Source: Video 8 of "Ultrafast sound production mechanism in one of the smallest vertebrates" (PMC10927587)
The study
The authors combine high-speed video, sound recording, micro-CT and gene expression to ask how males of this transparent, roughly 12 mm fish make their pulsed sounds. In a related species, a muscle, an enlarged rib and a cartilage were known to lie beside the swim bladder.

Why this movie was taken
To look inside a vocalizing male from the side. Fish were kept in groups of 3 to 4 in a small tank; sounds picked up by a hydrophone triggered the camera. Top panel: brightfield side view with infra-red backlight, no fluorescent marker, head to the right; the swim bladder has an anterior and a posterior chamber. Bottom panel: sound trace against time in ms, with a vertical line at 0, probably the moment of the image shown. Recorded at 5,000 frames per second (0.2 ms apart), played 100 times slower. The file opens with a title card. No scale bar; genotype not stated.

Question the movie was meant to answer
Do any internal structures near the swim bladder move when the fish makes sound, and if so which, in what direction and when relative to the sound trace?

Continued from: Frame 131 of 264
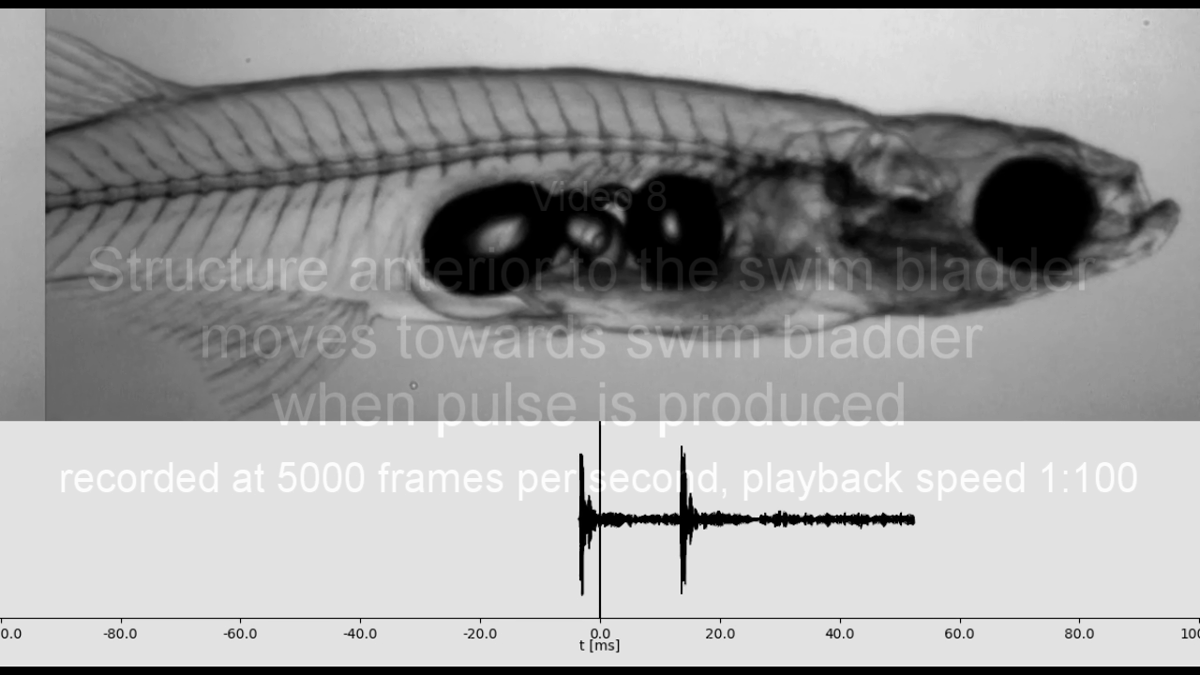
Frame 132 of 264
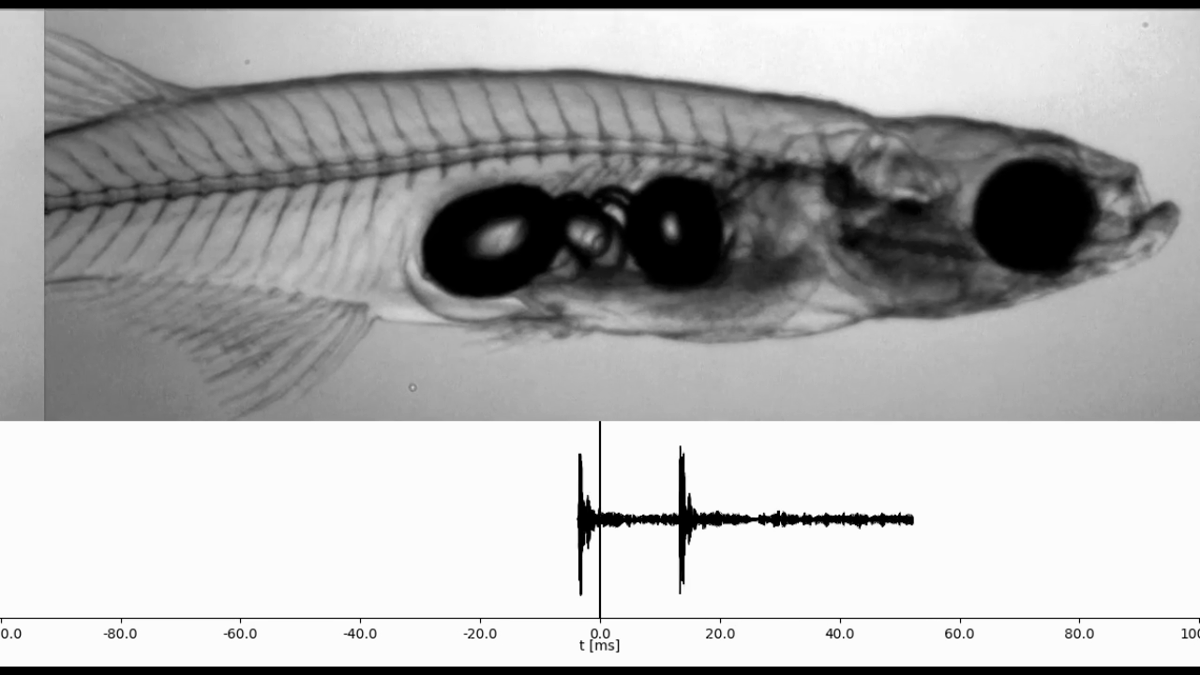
The male remains silent between pulses, about 3.6 ms after the first began and just over 13 ms before the second. The trace has advanced by only 0.2 to 0.3 ms, and no internal structure visibly moves relative to the spine or bladder. The front edge of the anterior chamber and the dark oblique streak beside it keep their spacing, with a thin bright wedge of clear tissue between them. Any driver is therefore at rest or held still against the chamber. Since its arrangement has not changed since the pulse began to show, this may be a held posture, and it is not yet safe to treat it as the resting one.

With the title gone, the whole region ahead of the bladder is visible. The view has a limit: the gas chambers block most of the backlight, so a rib or cartilage lying over the chamber's flank would be hidden, and movement straight inward from the side would barely register. A part sliding tailward towards the chamber's front edge should still show as a narrowing of this gap.

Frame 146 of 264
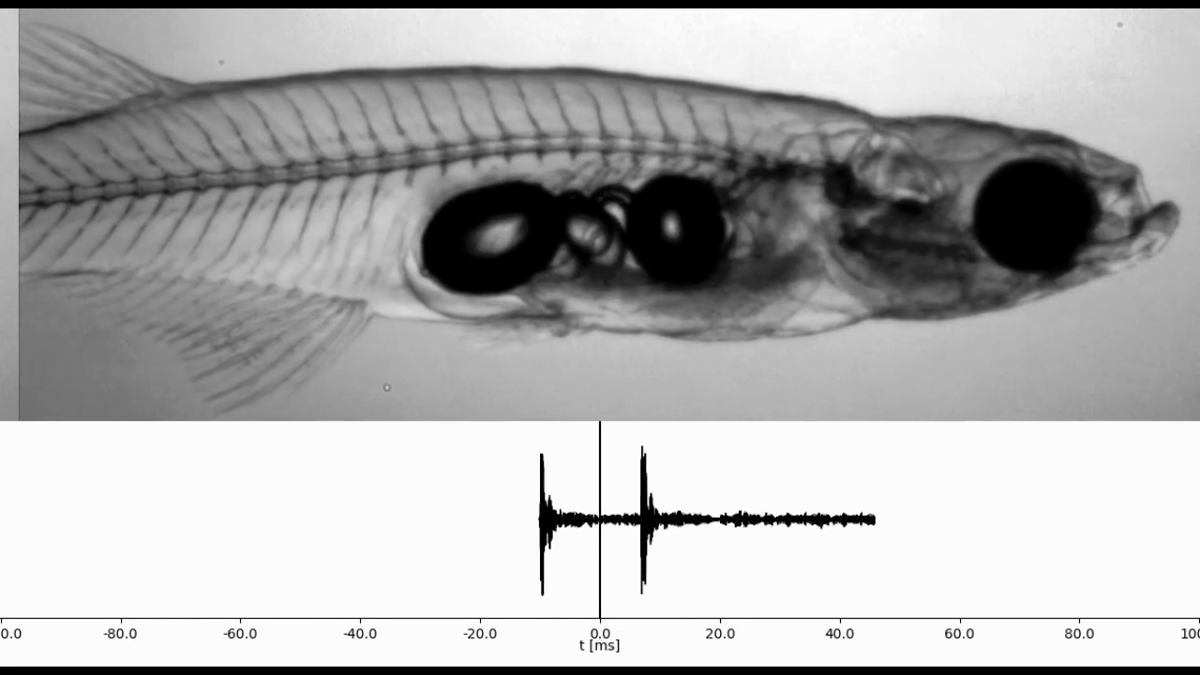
The sonic apparatus lets go early in this stretch. Between about 4.0 and 4.8 ms after the first pulse began, the dark tissue at the upper front of the anterior chamber draws forward in a single step, the bright gap it had partly covered opens again, and the lower front margin of the chamber closes up against the oblique streak. The chamber becomes slightly longer from front to back. All this is relative to the bladder and spine, so it is neither drift nor tilt.

The first pulse therefore probably pushed something onto the chamber, and the muscle held it there for at least 4 ms, well after the sound had died away. The release makes no audible click. The bladder probably radiates only when struck more sharply than it is released, even though the return is quick too. From then until about 10 ms after the pulse, nothing moves beside the bladder, so the apparatus has reset with some 7 ms to spare before the next burst.

He drifts steadily forward at roughly 3 cm/s. The trunk also rises slightly relative to the head, increasingly toward the tail. This is probably a slow pitch or slight swimming bend rather than sonic action.

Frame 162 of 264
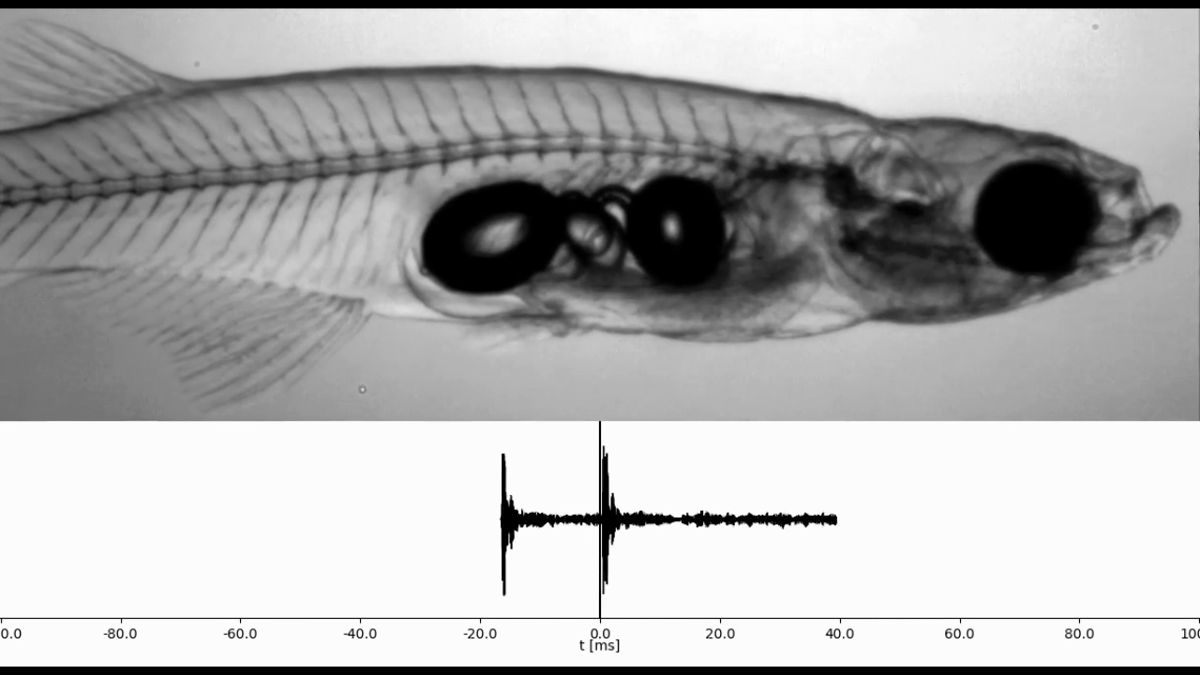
The male has reached the brink of his second pulse: after about 6.5 ms more of near-silence, its onset lies within roughly half a millisecond of the time mark. Through this lead-in the gap in front of the anterior chamber does not steadily close, and the oblique streaks there keep their spacing from it. The chambers also keep their outlines, so no slow, visible pressing of the bladder precedes the sound.

This weakens the idea of gradual loading by a part sliding tailward over several milliseconds. The sonic muscle may be building tension almost isometrically against a stiff or held element, to be released as a rapid strike. A very fast contraction, or slow movement hidden against the chamber's flank, remains possible. Any visible tailward stroke must therefore come very late, close to the sound.

He keeps drifting forward at about 3 cm/s, with no strong swimming bend.

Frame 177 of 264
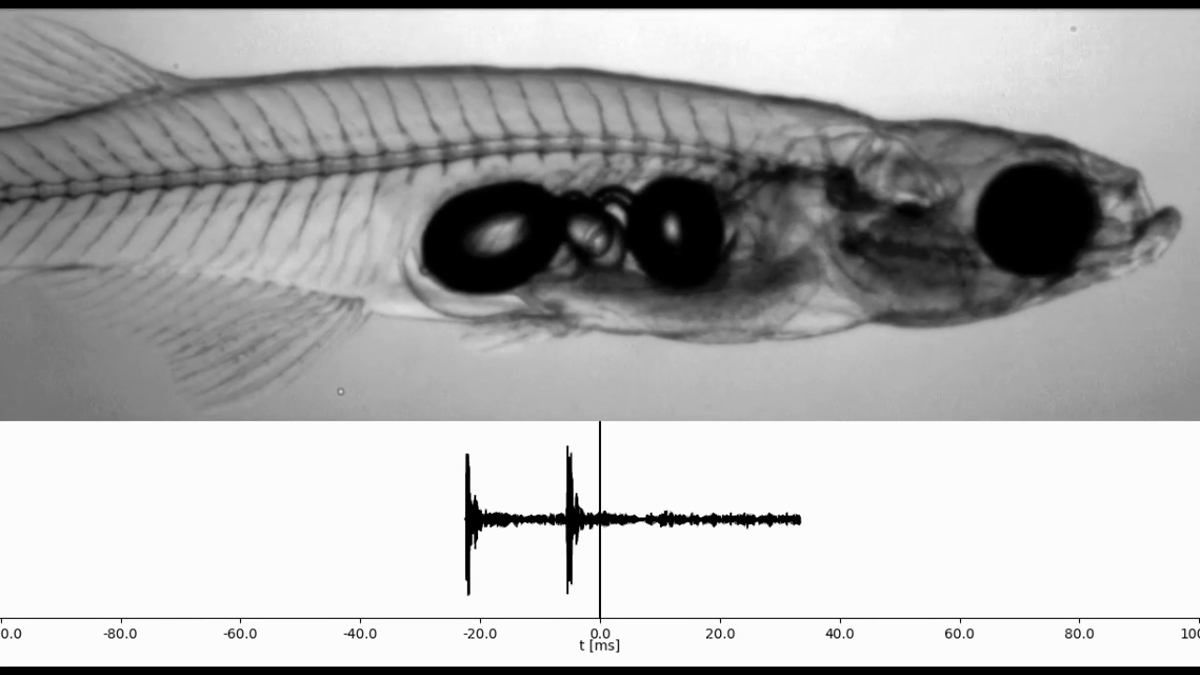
The male produces his second pulse, and a structure in front of the swim bladder is driven towards it. Within half a millisecond or so of the sound's onset, in one step, dark tissue at the upper front of the anterior chamber shifts tailward by a few hundredths of a millimetre (for a 12 mm fish) and covers the upper part of the bright gap there. At the same moment the chamber shortens by about 3% from front to back: its lower front margin retreats from the oblique streak, which now stands out, and its rear margin moves slightly forward. The posterior chamber shows no comparable change.

This fits a stiff part pressed abruptly into the chamber, squeezing its gas and setting it ringing. In males of this species, the drumming muscle covers a conical cartilage just in front of this chamber and inserts on an enlarged fifth rib (PMC8460714). The tailward-moving tissue is probably that cartilage, but its outline is not resolved. No gradual approach shows beforehand; whether the movement leads the sound by a fraction of a millisecond is too fine to tell.

The push is then held. The chamber is still shortened about 5.5 ms after onset, although the loud sound ended some 3 ms earlier. The pulse therefore belongs to the strike, and the muscle probably stays contracted after it.

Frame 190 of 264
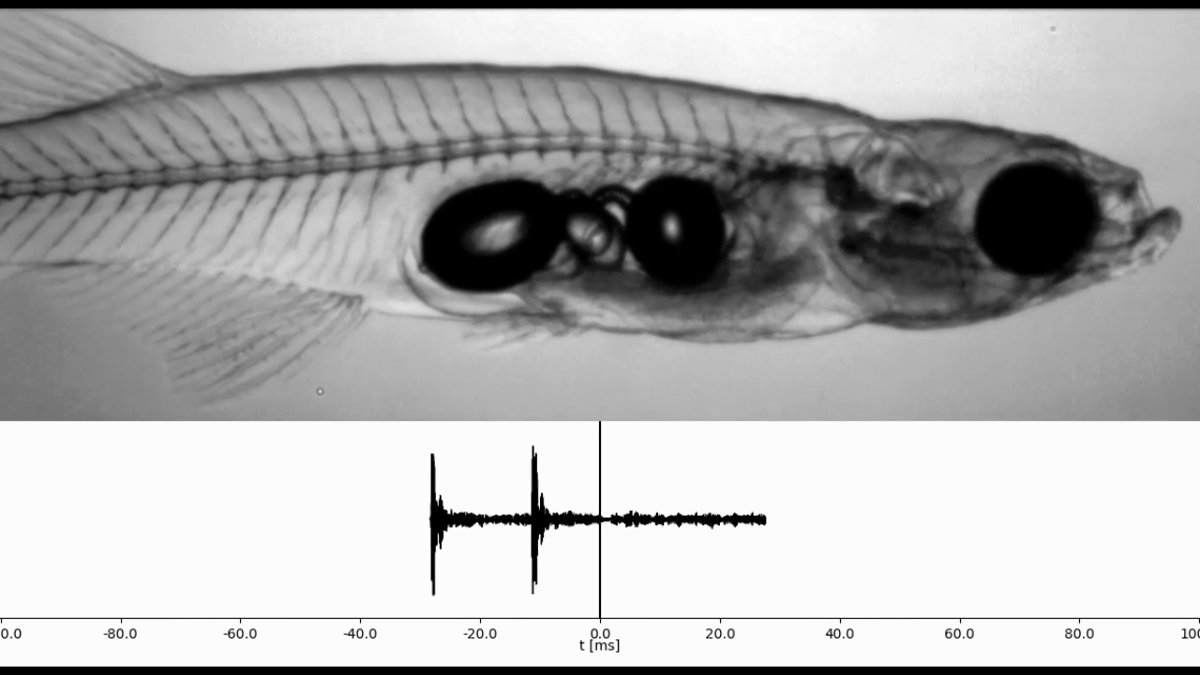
The sonic apparatus releases the bladder almost at once in this interval. About 6 ms after the second pulse began, the dark tissue at the upper front of the anterior chamber springs forward again within one step, the bright gap reopens and the lower front margin moves back up against the oblique streak. The chamber recovers its front-to-back length. Nothing further changes there up to about 11 ms.

The part was thus held against the chamber for roughly 5 ms, probably for as long as the sonic muscle stayed contracted, and then let go. Elastic recoil of the rib, cartilage and squeezed gas probably drives the return. Video compression could make the step look sharper than it was, but the whole recovery takes less than 2 ms. It still makes no burst in the trace. The strike must therefore be more abrupt than the release in a way this frame rate cannot show.

A reset by about 6 ms leaves some 11 ms of the 17 ms cycle, so one muscle could serve both pulses. No third burst appears in the trace, which continues for nearly 28 ms beyond the time mark. He still glides forward at about 3 cm/s, with only a slight rise of the rear trunk.

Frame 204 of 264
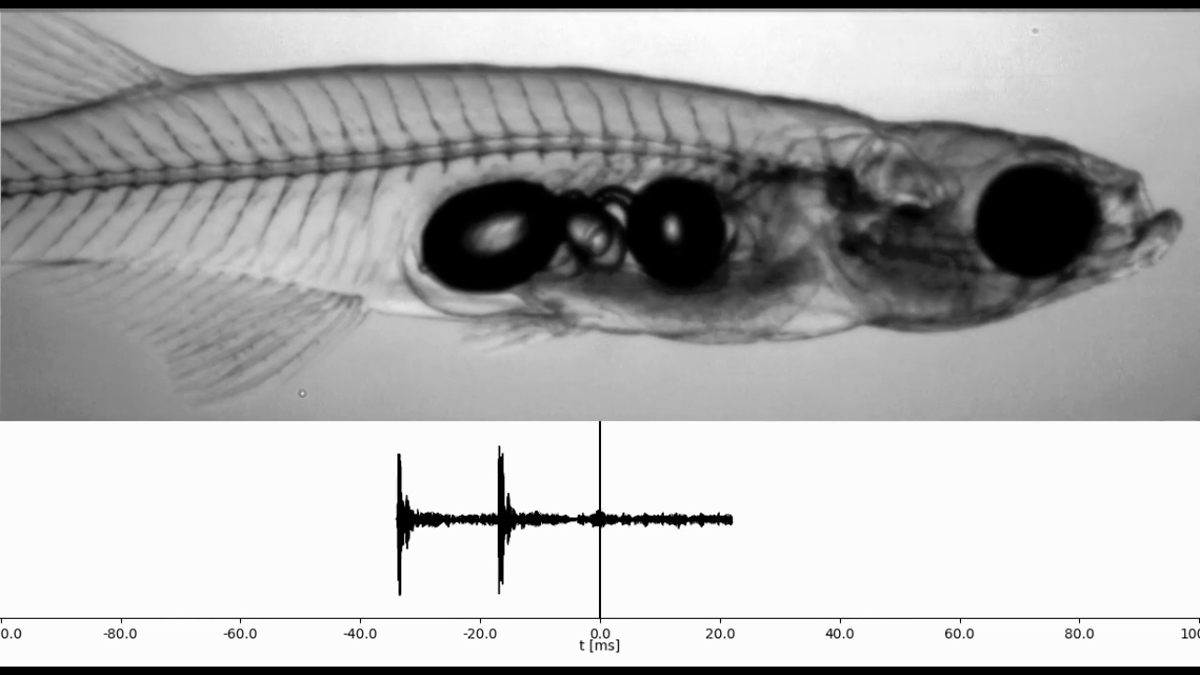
The sonic apparatus now appears to be at rest. About 17 ms have passed since the second pulse began, so a third would be due if the rhythm continued, but the trace shows no burst and nothing in front of the anterior chamber makes a stroke. The motor neurons have probably stopped driving the sonic muscle, although a contraction too weak to move the skeleton would not be seen.

Over these 5.6 ms, both chambers keep their outlines and the tissue and streaks beside the front wall stay essentially unchanged. The return at about 6 ms was therefore complete, with no slow tail of recovery. The contrast with the second pulse strengthens the link between stroke and sound, since his continuing forward glide does not reproduce the change. A tiny swell in the trace near this moment has no visible matching movement and may be noise.

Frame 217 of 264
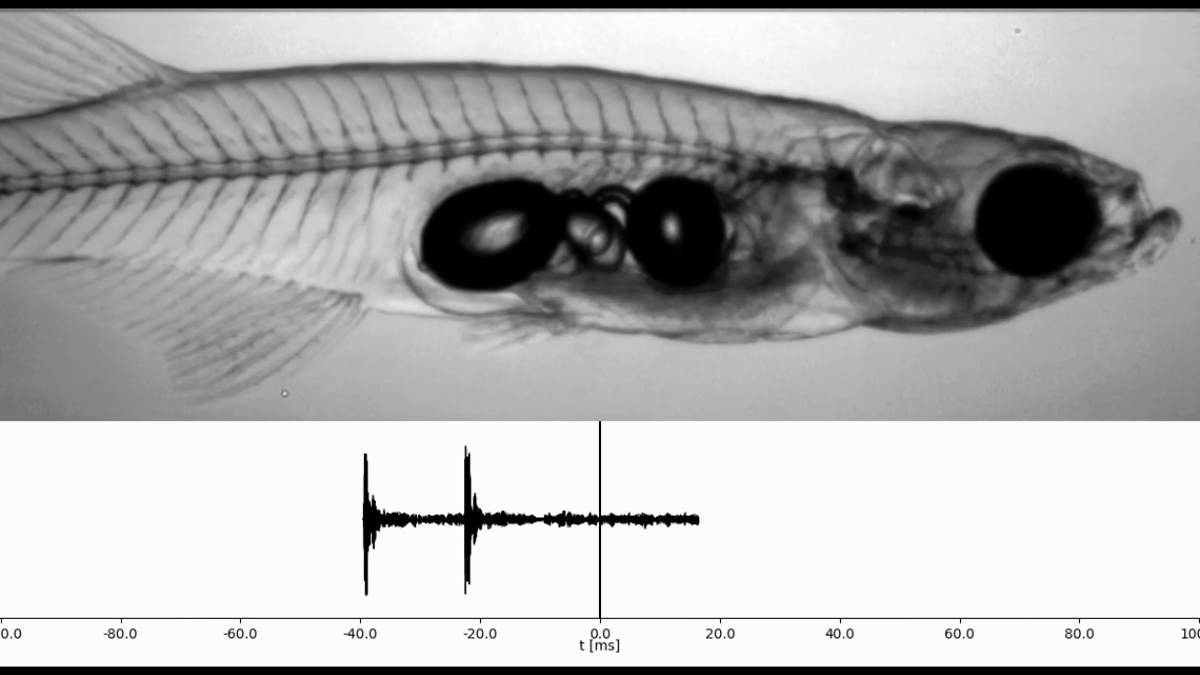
The sonic apparatus stays at rest. The male is now about 22.5 ms past the onset of his second pulse, well beyond one 17 ms cycle, and neither a sound burst nor a stroke in front of the anterior chamber has occurred. Over these 5.6 ms, the streaks beside the front wall hold their position and contrast, and both chambers keep their outlines, so no late stage of recovery is visible.

The bout therefore appears to end cleanly, without weaker trailing pulses. That suggests the motor command stopped rather than the muscle gradually tiring, although two pulses are too few to test fatigue and the neurons are not seen.

This rest also gives a control: he glides on, with the rear trunk rising very slightly, yet the tissue ahead of the bladder does not move tailward and the chamber does not shorten. Swimming and slight tilt alone are thus poor explanations for the change at the second pulse.

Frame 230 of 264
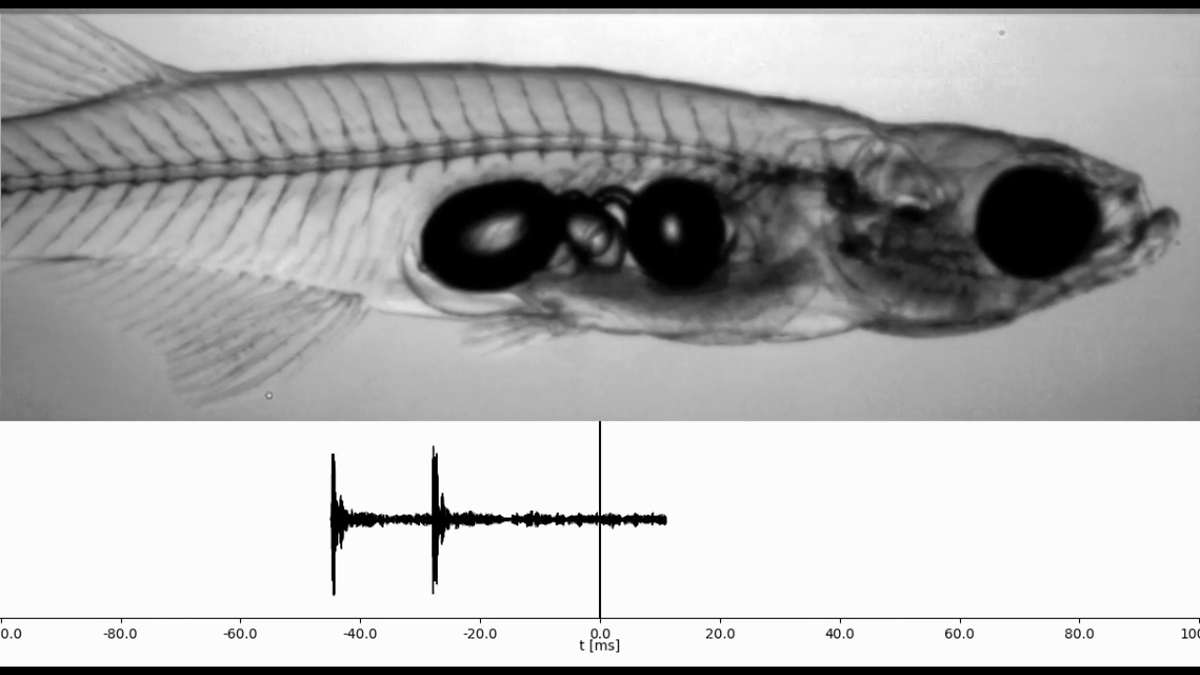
The sonic apparatus remains at rest, about 28 ms after the second pulse began, or more than one and a half cycles of the earlier rhythm. Over these 5.5 ms, the faint streaks in front of the anterior chamber neither shift nor sharpen, both chambers keep their outlines, and the trace stays at background level. The displaced part has therefore probably settled at a stable resting position, held by the passive stiffness of its attachments rather than by continued muscle pull, although steady muscle tone would look the same.

The male glides on with no clear swimming bend. Background specks slip past at slightly over 2 cm/s if he is 12 mm long, perhaps a little slower than before, as expected if drag is slowing a coasting fish. With only about 11 ms of quiet trace left, no third pulse will come in this recording, so how often such short bouts repeat cannot be learned here.

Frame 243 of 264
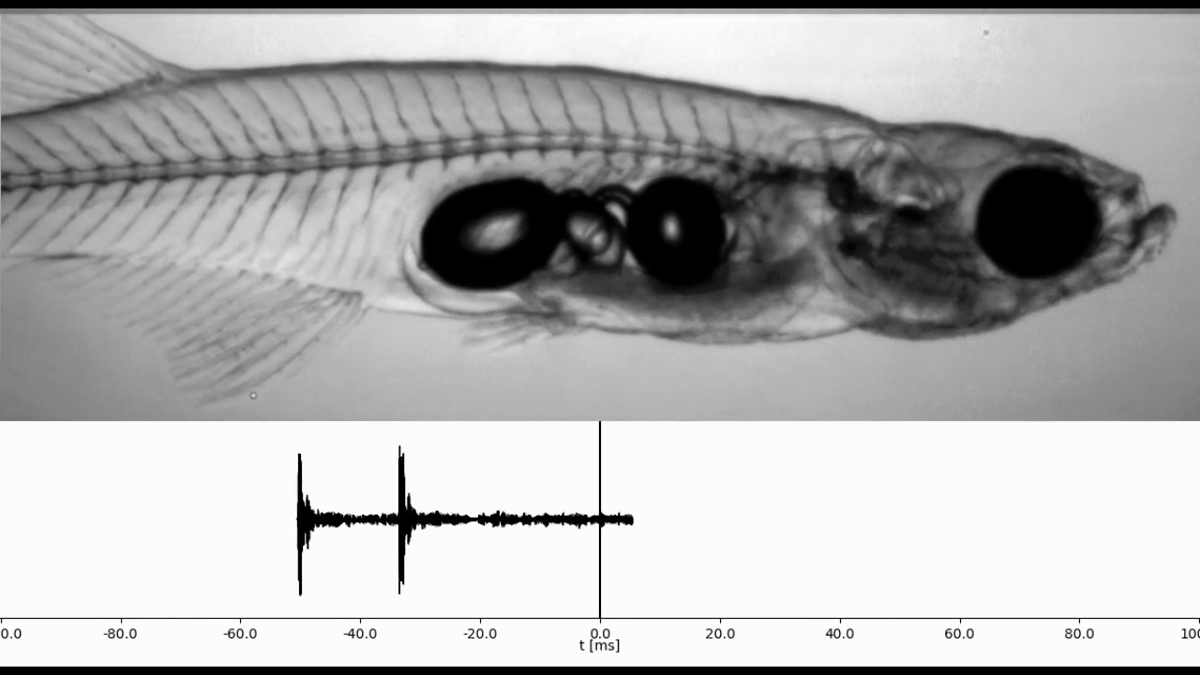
The sonic apparatus stays at rest, now about 33.5 ms after the second pulse began, which is two full cycles of the earlier rhythm. Over these 5.6 ms, both swim-bladder chambers keep their outlines, the faint streaks in front of the anterior one do not sharpen or approach it, and the trace stays at background level. A pattern generator that had merely skipped one beat would be due to fire again about now, so the command to the sonic motor neurons has probably stopped. Two pulses give only one interval, however, so this rhythm is loosely known.

The male still glides forward at roughly 2 cm/s, with the rear trunk rising very slightly and no tail beat evident. The jaw tip may draw back a little as the throat sinks, which could be a slow breathing movement, but the change is marginal. It has no matching sound or movement beside the bladder, so it gives no sign of belonging to sound production.

